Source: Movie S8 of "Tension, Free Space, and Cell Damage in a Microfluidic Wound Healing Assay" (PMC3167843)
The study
The authors grow confluent sheets of mouse mammary epithelial cells (CLS-1) on fibronectin in a 500 µm wide microfluidic channel. Side-by-side laminar streams deliver trypsin to one lane only, detaching the cells there without scraping. They film the remaining sheet and compare it with a classical scratch assay, to separate the effect of free space from that of cell damage.

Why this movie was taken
It follows a dense sheet (over 3000 cells per square mm) after the central lane was cleared with trypsin, leaving sheet on both sides of the gap. No peroxide, lysate or blocking antibody is mentioned for this movie. After trypsin, plain medium normally flows slowly along the channel (0.5 µl/min). Single brightfield panel, no fluorescent marker. The printed clock (days, hours:minutes:seconds) runs from 0 to 21 h 28 min; 162 frames, so about 8 min apart if evenly spaced. Printed scale bar 100 µm.

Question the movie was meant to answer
What happens to the cleared space over time, and how do cells at its edges and cells further back in the sheet behave and move?

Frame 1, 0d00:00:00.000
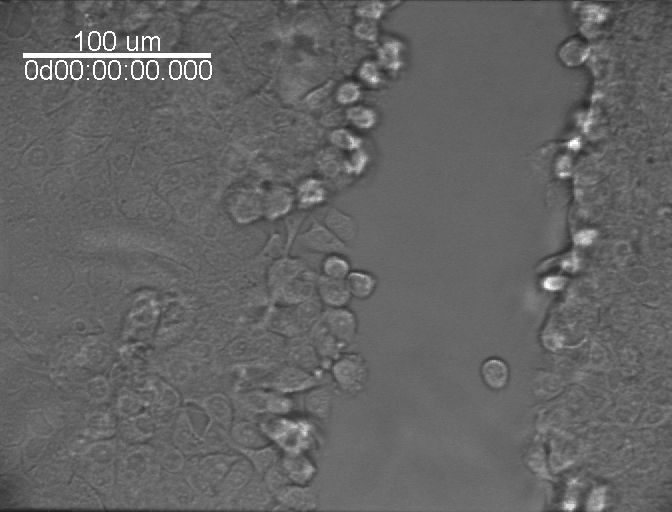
Two sheets of mouse mammary epithelial cells face each other across a strip of channel floor, roughly 100–120 µm wide, that trypsin has just emptied. In an epithelium like this, cadherin junctions tie neighbours together and integrins grip the fibronectin, so each cell is both anchored below and held laterally, and crowding limits how far it can spread. Trypsin cuts those surface adhesion proteins, so cells in its lane come off largely intact rather than torn open as in a scratch. The experiment therefore asks whether free space alone, with little cell damage, is enough to set the sheet moving, and how far back from the edge the response reaches.

At this moment the margins have not begun to advance. Many border cells are rounded and refractile, strung along both edges, which suggests that trypsin at the boundary of its stream partly released them; some may instead be dying. Few edge cells show a clear broad, flat lamellipodium, though a few angular cells on the left margin remain spread. One round cell sits alone in the gap, either a survivor still attached or one that has settled there. Behind the edges, cells remain flat and tightly packed, with nuclei and borders faintly visible, so the interior looks like an intact monolayer.

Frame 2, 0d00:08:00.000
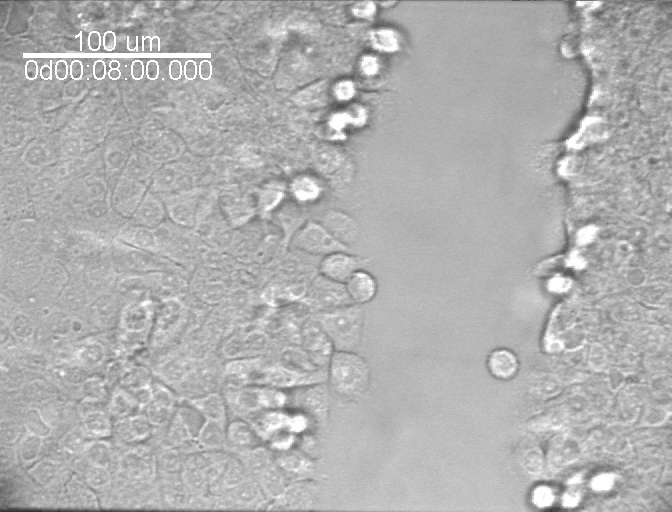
Both sheets recoil from the gap in these 8 minutes, while some border cells begin to recover from trypsin. Cells across the left sheet, out to about 150 µm behind its margin, move together about 2.7 µm away from the gap, and cells 25–45 µm inside the right sheet move about 1 µm the other way. The opposite directions rule out a simple stage shift. Removing the central lane probably cut the lateral pull that cells there exerted through their junctions, so actomyosin tension in the remaining sheets draws them back; no force is measured here.

At the left margin, several domed cells have flattened, and one lower down shows a clear nucleus inside a broad, thin body. Probably surviving or recycled integrins re-engage the fibronectin and actin pushes the membrane out. This favours partial release over death for those cells, although a few round cells may have washed off and uncovered flat neighbours.

Other border cells stay rounded and refractile, so recovery is uneven; these may be more fully detached or dying. The lone cell in the gap shifts by several micrometres and remains round, suggesting weak attachment.

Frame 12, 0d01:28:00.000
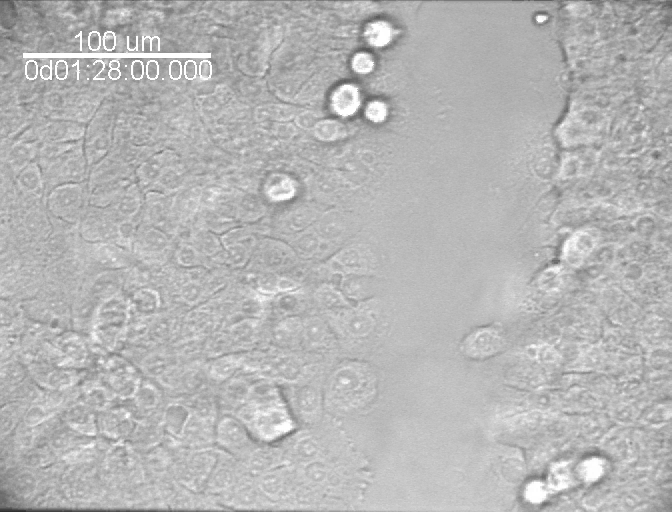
The left sheet flows backward, away from the gap, even as its border cells spread forward into it. Cells 85–150 µm behind the left margin retreat about 10 µm more, at roughly 10 µm/h at first and 4 µm/h by the end, while cells nearer the margin retreat less and stop sooner. Cells a few tens of micrometres inside the right sheet hardly shift, and its margin moves several micrometres into the gap, so this is not the whole field drifting. Probably tension stored in the dense sheet shortens it once its neighbours are gone, and renewed grip at the edge then holds it. Retraction under trypsin is reported to be faster in denser sheets in this same study.

Meanwhile, left border cells flatten into broad, thin bodies with visible nuclei, and the lower margin gains roughly 25 µm, mostly within the first hour. Since the cells behind move the other way, this gain is re-spreading, probably by Rac- and Arp2/3-driven lamellipodia, and not transport of the sheet. The upper right border stays sharp and thick.

The lone cell becomes oval and shifts about 15 µm, so it is a live survivor regaining traction, although flow may contribute. Near the upper left margin, thin lamellae extend past round cells that have not recovered. Two touching round cells there become one larger outline; overlap, engulfment or fusion could explain that.

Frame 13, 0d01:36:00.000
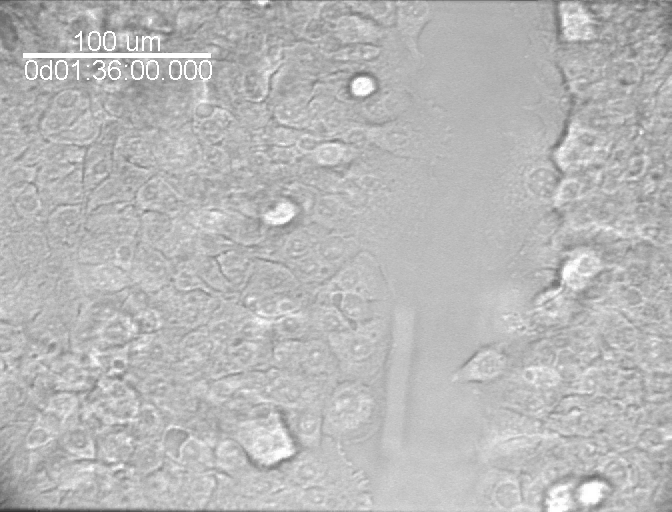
The sheet is shedding its failed border cells while its living margin keeps spreading. Almost every landmark, including cells deep in both sheets, is displaced together by about 12 µm along the channel, so that is a field shift, not migration. With the shift removed, cells deep in the left sheet move less than 1 µm across the channel, so their backward flow has nearly stopped. Three of the four round cells on the upper left margin are gone, including the large outline from the last note, and flat cells occupy that place. They probably never rebuilt enough integrin adhesion to resist the flow, and an abrupt loss fits detachment better than re-spreading within 8 minutes. The faint cell-wide streak along the gap may be something drifting past during exposure. The lower right round cell probably just left the view.

The lone survivor changes from an oval into a teardrop with a point reaching across the gap, so it is gaining polarity and traction. On the opposite margin, a flat nucleated cell stands clearer ahead of the thick border, so that border is not the true front there.

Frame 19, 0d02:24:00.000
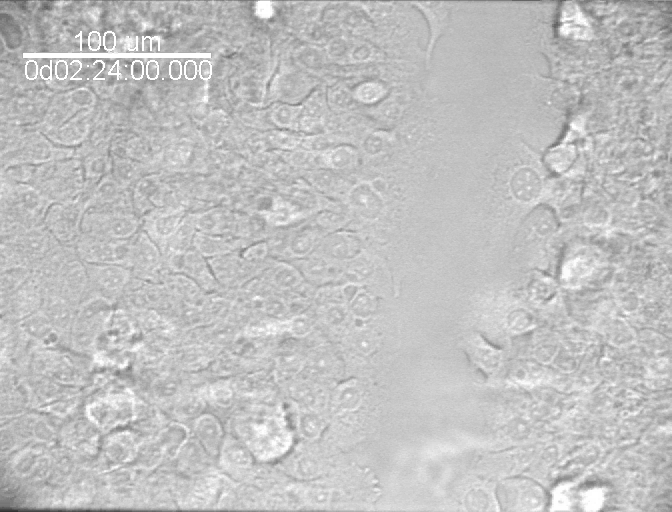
The opposite (right) sheet now moves whole cells into the gap, as well as spreading its edge. Its flat leading cell carries its nucleus about 10 µm forward in 48 minutes, and a second broad, nucleated cell emerges below it. The angular border behind them lags and pinches into a rounded cell on a narrow neck. Probably Rac-driven protrusion and new integrin grip at the front outpull the older attachments.

The left sheet's retreat is over: cells deep inside it hold still, within about 0.5 µm, while those near the front move 2–3 µm toward the gap. The pull has probably begun to pass backward from the newly gripping edge.

Two round, refractile cells behind the left front flatten progressively, one into a nucleated oval, so recovery from rounding can take over two hours. I see neither divide.

The lone survivor extends thin points toward the gap, then withdraws them and ends as a broader, concave-edged cell near the right sheet. Its earlier polarity was therefore not a lasting commitment to cross.

Deep in the left sheet, a lumpy cluster reshapes and a neighbouring cell domes up, possibly from crowding, extrusion or death.

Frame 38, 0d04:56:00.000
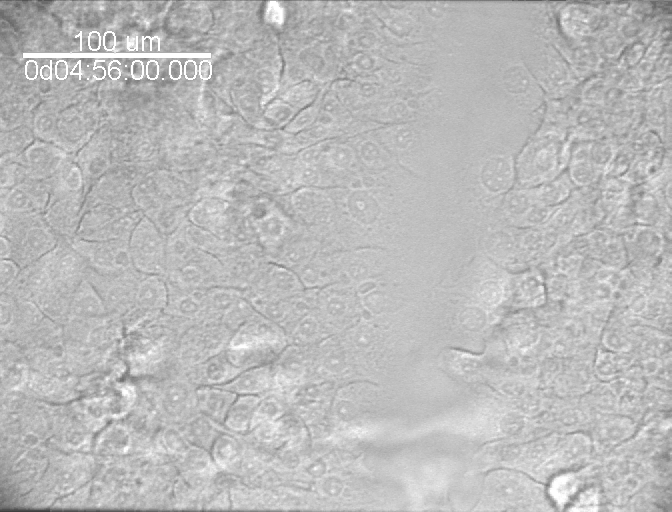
The follower cells behind the right front catch up, so this sheet now advances as a row rather than through one leader. Its forward motion falls off with distance: about 9 µm near the front, 6 µm some tens of micrometres back and 2 µm deeper, so followers move too. The pinched border cell re-flattens, shows its nucleus and brings its front up against the leader's nucleus. The leader meanwhile gains only about 15 µm in 2.5 hours, slower than before. Thin nucleated cells also emerge above it, where the thick border had stalled. Probably each cell's new integrin grip, with cadherin contacts to the leader, draws the followers forward.

The survivor moves about 10 µm farther into the gap, but sheet cells reach it, so it now seems to join the front; whether junctions have formed is not visible.

The left sheet makes almost no net advance; mainly in its upper part, cells elongate toward the gap. Several domed cells in both sheets flatten, extending the slow recovery beyond the margin. The deep left cluster tightens into a creased knot, perhaps neighbours contracting around a dying or extruding cell.

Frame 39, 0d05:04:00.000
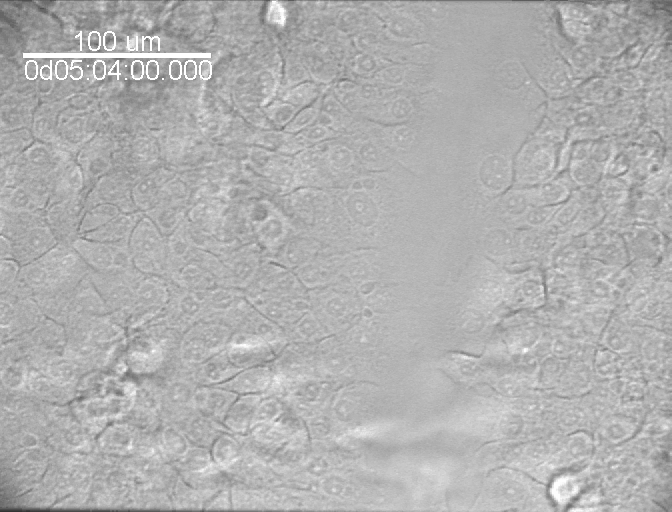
The fronts make no measurable headway in these 8 minutes: leading nuclei on both sides, and the survivor's pointed edge, stay within about 1–2 µm. That suits sheets that were advancing only slowly over the previous hours.

The clearest activity is deep in the left sheet, where the creased knot changes shape. Its bright central fold narrows and its lower crease shortens, so a lumpy, rounded body roughly 35 µm across, already partly outlined there, now shows a fuller rim. A smooth dome beside the upper crease persists. Actomyosin tension there has probably redistributed, letting squeezed cells round up between the creases. Blebbing of a dying cell or an early extrusion could look the same, and no cell visibly leaves the layer. The cluster's earlier tightening is therefore not steady.

On the right, the thick border behind the leader also changes shape, with a rounded outline clearer just below it, so follower cells are still rearranging. Other borders look sharper too, but a slight focus change could explain that.

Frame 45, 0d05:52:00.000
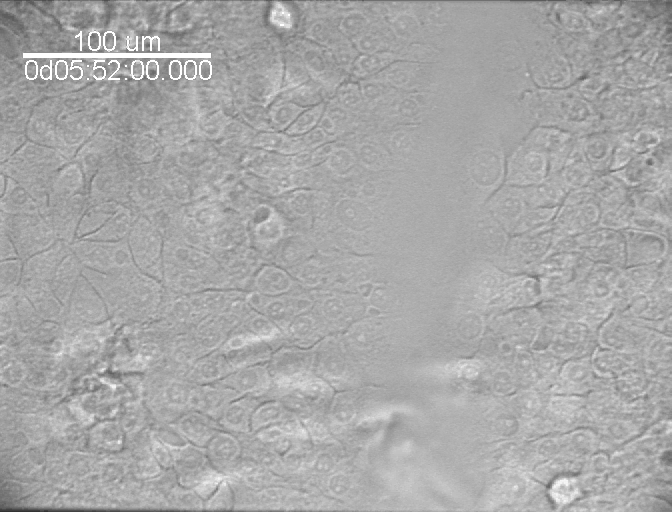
The right sheet is advancing slowly as a smoother front, while the survivor in the gap contracts. The leader's nucleus moves about 5 µm farther into the gap, and the thick folded border behind it thins until a broad, nucleated follower lies flat against it. Actin spreading and renewed integrin grip have probably let that follower use its slack membrane to catch up, which supports an advancing row more than a leader towing passive cells.

The survivor's broad lower lamella shrinks first, then its pointed edge fades and leaves a compact, refractile body. Myosin contraction may be winning over weak adhesion, although entry into mitosis or death could also round it. Flat sheet cells now show nuclei around it, but its supposed joining of the front looks less secure.

The left front barely moves. Deep behind it, the large dome beside the knot loses definition, with no cell visibly expelled, while borders radiating from a shared vertex lengthen and shift. The interior is therefore remodelling without visible streaming toward the gap.

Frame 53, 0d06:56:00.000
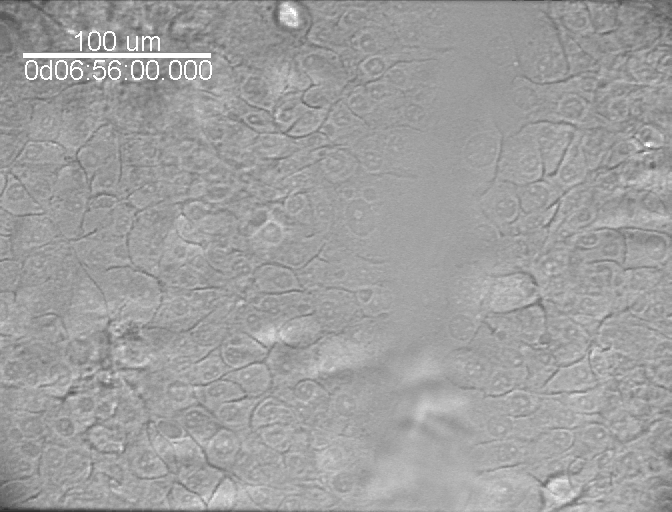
The right sheet keeps closing the gap slowly, while on the left individual front cells move within a sheet that otherwise stands still. One flat left front cell carries its nucleus about 5 µm forward in 64 minutes, although cells across that sheet show no net movement toward the gap. The right front gains about 3 µm and cells some tens of micrometres behind it 1–2 µm; its leader also slides roughly 10 µm along the edge. Whole cells are therefore moving, probably by integrin traction, but only the right sheet does so as a group.

Behind the right leader, followers take on clear polygonal borders, but one cell lower on that front rounds up into a dome about 25–30 µm long with thin attached tails. Local contraction could do this; mitosis remains possible, though I see no division. The compact survivor is no longer distinguishable among flat nucleated cells, so its fate is unresolved. The blurred patches are out of focus and say little about the gap's lower part.

Deep in the left sheet, long borders meeting at the shared vertex give way to broader polygons, and the knot flattens as nucleated cells become visible. This favours relaxation and neighbour rearrangement over extrusion, which I never saw.

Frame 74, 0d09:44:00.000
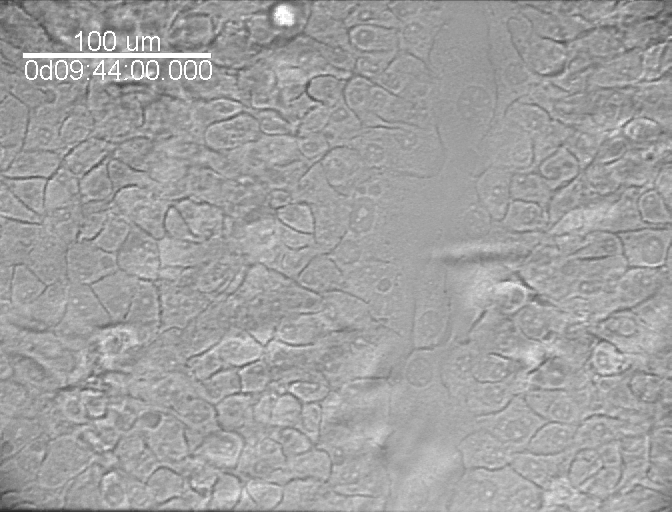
The two sheets are now close enough for contact to begin, as the right front puts whole cells into the lower middle of the gap. A nucleated cell there has moved roughly 15 µm leftward, and its elongated body now lies beside the left front with another nucleated cell below it. Whether junctions have formed is not visible. Higher up, a clear strip of about 20 µm persists. The left margin spreads a thin lamella there while a tracked nucleus behind it shifts only about 2 µm, so protrusion outpaces cell transport. Deeper in the left sheet, beyond about 120 µm, cells drift about 4 µm away from the gap, so that sheet is being stretched and does not follow its edge. The right leader slides about 25 µm along its edge, gaining only a few micrometres inward, so open space does not fix its direction.

The domed cell behind the right front stays contracted for nearly three hours without dividing, which makes ordinary mitosis less likely; a second creased, star-like site forms below it.

Behind the left front, a refractile cell stands up as a spindle for about an hour and a half, then flattens. Nearby borders straighten and exchange positions, probably as actomyosin tension shifts.

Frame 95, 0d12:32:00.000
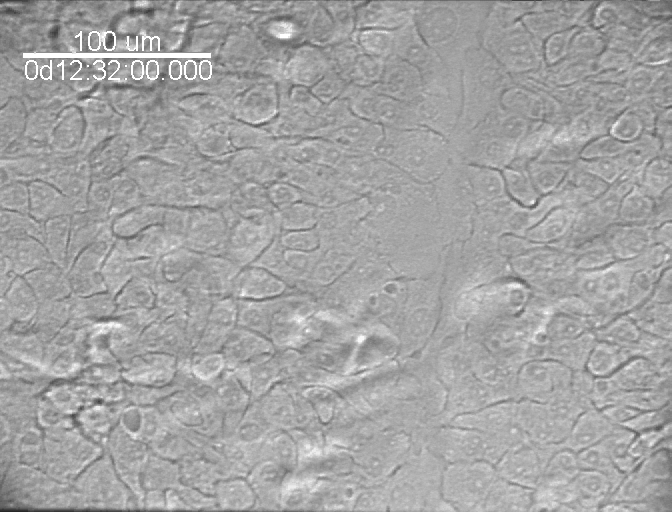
The two sheets are meeting unevenly, reducing the gap to a narrow seam below, while an upper strip remains open, about 10 µm wide at its tightest. The elongated cell in the lower middle, which came from the right front, now tilts and bridges the seam: its nucleus stays near the left front, it keeps a long border toward the right sheet, and its border with the left sheet becomes indistinct. Beside it a refractile ridge forms, and by the end a fold stands just behind the left front. Contact may be compressing cells there, with cadherin engagement slowing protrusion, though brightfield cannot show junctions. The right sheet, including its interior, moves about 5 µm toward the seam, and the left front advances a few micrometres to meet it.

Behind the right front, the contracted cell broadens into a smooth dome and loses its tails, while the star-like site below it relaxes, probably as tension falls.

Deep in the left sheet, one cell bulges into a refractile lens for under an hour and flattens by 12 h. It never becomes a sphere or a pair, and one nucleated cell remains there, so a transient fold fits better than mitosis. The lumpy cluster farther back gathers into rounded lobes again, so its earlier relaxation was temporary.

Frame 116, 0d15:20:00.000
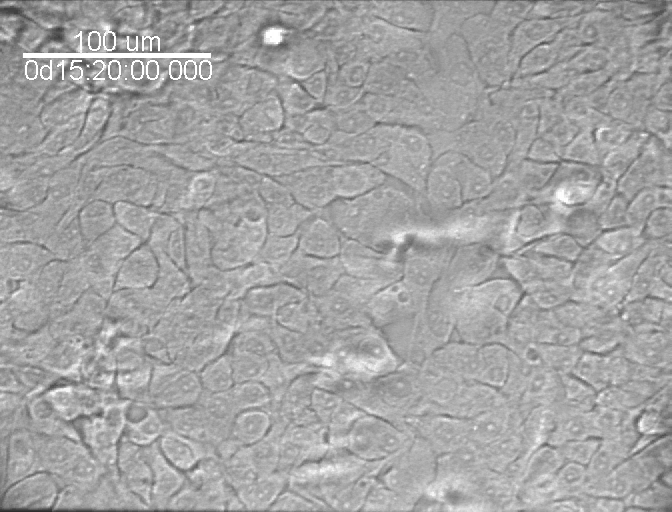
The sheets now join by moving whole cells into the seam, and open floor shrinks to separate pockets. The right sheet converges as a body: cells near its front move about 4 µm toward the seam and those farther back 5–7 µm, while left cells gain only 2–3 µm, so the right interior presses up behind its front. Just below the upper pocket, nucleated cells stand side by side across the former strip, most clearly in the last hour, and farther down flat polygonal cells now span it. Contact at several points probably lets cadherin engagement quiet protrusion, though junctions are not visible.

Closure is not one-way. By 14:56 a smooth, lens-shaped space appears beside the ridged left front, and by 15:20 it is a cell-free-looking pocket with a concave edge. Local retraction may have reopened floor, although a very thin lamella could look the same.

A refractile knot shifts tens of micrometres from the left front toward the seam, sharpening by 14:24 into a ridge reaching the right sheet. It could be a tension-bearing fold or a raised cell. The lower fold fades into flat nucleated cells, so compression there probably eased.

Behind the upper left front, cells stretch toward the gap, while the deep cluster remains contracted, its borders drawn into spikes.

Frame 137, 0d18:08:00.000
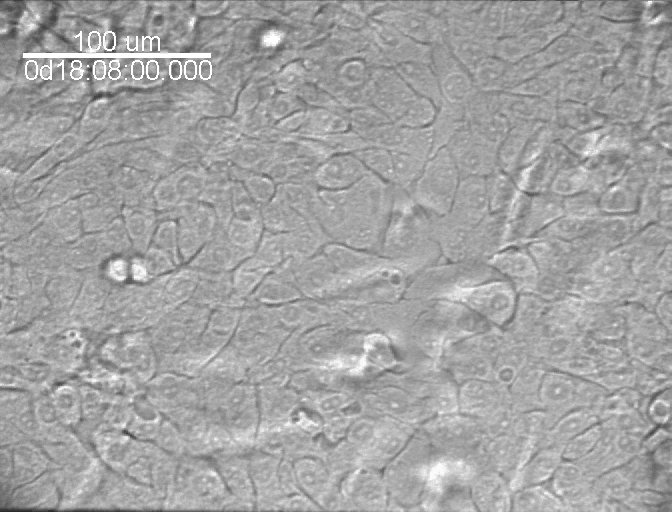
The sheets are now sealing the last open floor, and a cell deep in the left sheet divides, the first convincing division here. Roughly 150 µm behind the seam, it is already a smooth round outline by 16:32, domes up by 17:12, splits at about 17:52 and is a tight refractile pair with a furrow by 18:08. That sequence fits mitotic rounding and cytokinesis. One division cannot show that free space triggered it.

The upper strip now holds an elongated, nucleated cell. The pocket beside the left ridge also loses its clear outline, with a nucleus visible there by 16:48, so that retraction was probably temporary. The refractile ridge across the seam shrinks and gives way to flat nucleated cells, leaving a small spike.

After contact, the left sheet pulls back locally. Cells within about 70 µm of the seam shift roughly 5 µm away from it, while the right sheet hardly moves. A cell with two vacuoles beside the seam travels about 10 µm, mostly along it. Tension is probably being rebalanced across the new joint.

It is redistributing unevenly: the deep left cluster loosens, while the left front's ridge gathers into a compact raised body. Behind the right front, a long fold rises parallel to the seam, possibly from compression across it.

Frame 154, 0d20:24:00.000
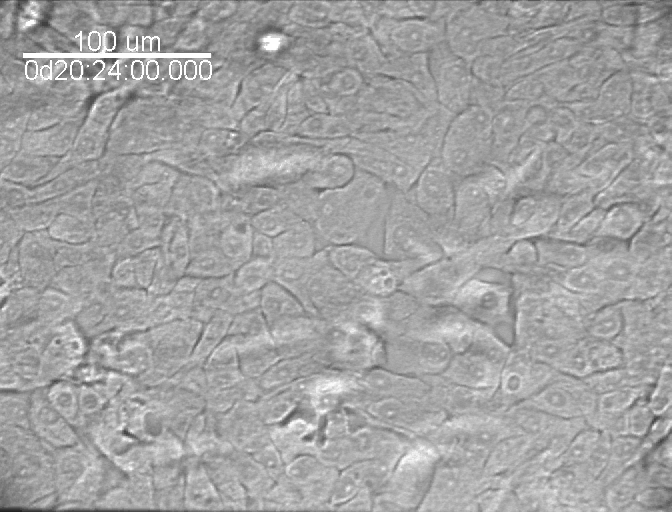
The gap is now essentially a joined sheet, with the cells along the seam still pulling on one another rather than advancing. The vacuolated cell there moves only about 3 µm in over two hours, while flat nucleated neighbours fill most of the former strip. Small smooth patches remain or appear between them; these may be bare floor or very thin lamellae.

Just right of the seam, one nucleated cell draws in progressively, leaving smooth margins inside straight, thick borders. Its neighbours probably anchor those borders while actomyosin contracts its body.

Tension shifts from site to site. The long fold behind the right front shortens and fades, and the left front's raised body loosens, but a new ridge rises farther up the left sheet by 19:12 and persists. The vacuolated fold below widens into a spiky, star-shaped hollow, suggesting local contraction or tearing.

The deep left refractile pair flattens within about 40 minutes into two small cells that share a new border, with no visible debris. Two daughters have therefore re-spread inside the layer, which makes the division secure.

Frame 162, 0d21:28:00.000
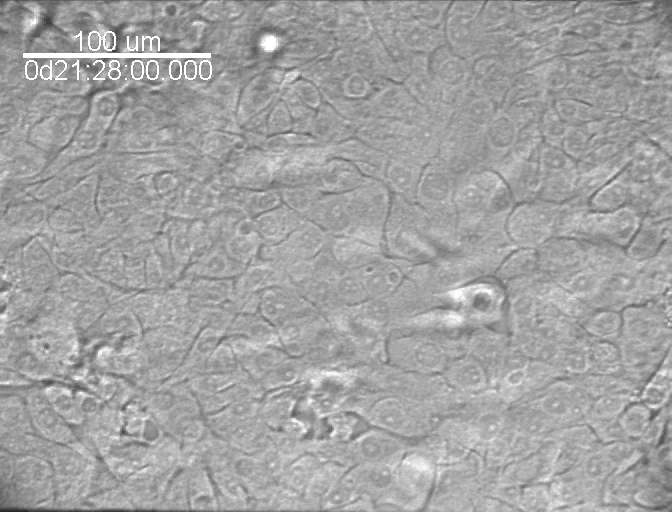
The joined sheet now relaxes along most of the seam while strain stays concentrated at a few sites. The left front's raised body holds until about 20:56, then flattens within some 24 minutes into thin cells, and the bright fold above the star-shaped hollow fades soon after. Actomyosin contraction there has probably eased, letting the cells spread. As the vacuolated cell thins, its two vacuoles move apart, from about 6 to 13 µm.

The smooth patches on the left side of the seam acquire clear borders and nuclei, so they were more likely very thin cells than bare floor.

The nucleated cell right of the seam does the opposite. It becomes compact and refractile, with streaks trailing across the seam, while the smooth spaces around it narrow. Its neighbours may be squeezing it upward; early extrusion is possible, but it has not left the layer.

The star-shaped hollow and deep left knot persist, and upper left cells now fan around a shared vertex. Closing the gap has not stilled the sheet.

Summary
The epithelium first recoils, then closes the cleared strip by spreading its margins and later by moving whole cells. At 0 h many border cells are rounded beside a gap of about 100 µm. In the first 8 minutes both sheets shift away from the gap, and by 1 h 28 the left interior has flowed about 13 µm backward, slowing from about 20 to 4 µm/h and stopping near 1 h 30. Over the same time its border cells re-spread forward, probably as integrins re-engage fibronectin; several that failed are lost by 1 h 36. By 2 h 24 the strip is roughly halved at mid-height and nucleated cells lead the right front. Progress then slows: at 5 h 52 about 50 µm remains at mid-height, although followers have caught up with the leader. The fronts approach contact below by 9 h 44, leave pockets at 15 h 20, and form an essentially continuous layer by 20 h 24. One interior cell divides at about 17 h 52. At 21 h 28 most of the seam has flattened, but strained or contracted cells persist. Actomyosin tension is inferred, since no molecule or force was measured.

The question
The movie shows clearly that the space fills: open at 0 h, narrowed at 2 h 24 and 5 h 52, in pockets at 15 h 20, joined at 21 h 28. Edge cells flatten, extend thin lamellae and carry their nuclei forward, with local stalls, sideways sliding and at least one apparent temporary retraction.

Cells further back behave differently in the two sheets. On the left they move away from the gap for about 90 minutes, then mostly hold still, and drift back another few micrometres between about 7 and 10 h while the edge spreads forward. On the right, after an initial recoil of about 1 µm, they follow their front: about 9, 6 and 2 µm with increasing depth between 2 h 24 and 4 h 56, and 5–7 µm between 12 h 32 and 15 h 20. The right sheet therefore does most of the bulk closing. There is no fixed mark on the floor, so small absolute drifts are uncertain, but the difference between the sheets cannot come from a stage shift. Closure happened without scraping, but some border cells were lost or possibly dying, and there is no scratch or uncleared control here, so free space cannot be separated from damage.

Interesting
1. The left edge advances while the cells behind it retreat, so early closure there is re-spreading, not migration of the sheet. The flow is clear and its decay fits release of stored tension, but softened adhesion after trypsin or a pull from beyond the view could contribute. Traction microscopy, blebbistatin, and sheets of different density would test it.

2. The deep left cluster gathers and loosens repeatedly, and is still creased at 21 h 28. It could be a site of recurrent contraction, crowding or dying cells. The reshaping is clear; the cause is uncertain. Image myosin with a caspase reporter, and film an uncleared sheet to see whether the gap matters.

3. After contact, left cells near the seam pull back about 5 µm by 18 h 08. Later one cell right of the seam becomes compact and refractile, while a star-shaped hollow persists farther down on the left. Meeting fronts may concentrate stress, causing extrusion or small tears. My confidence in this is low, since neither outcome was seen. Longer confocal filming with E-cadherin and actin labels would distinguish them.

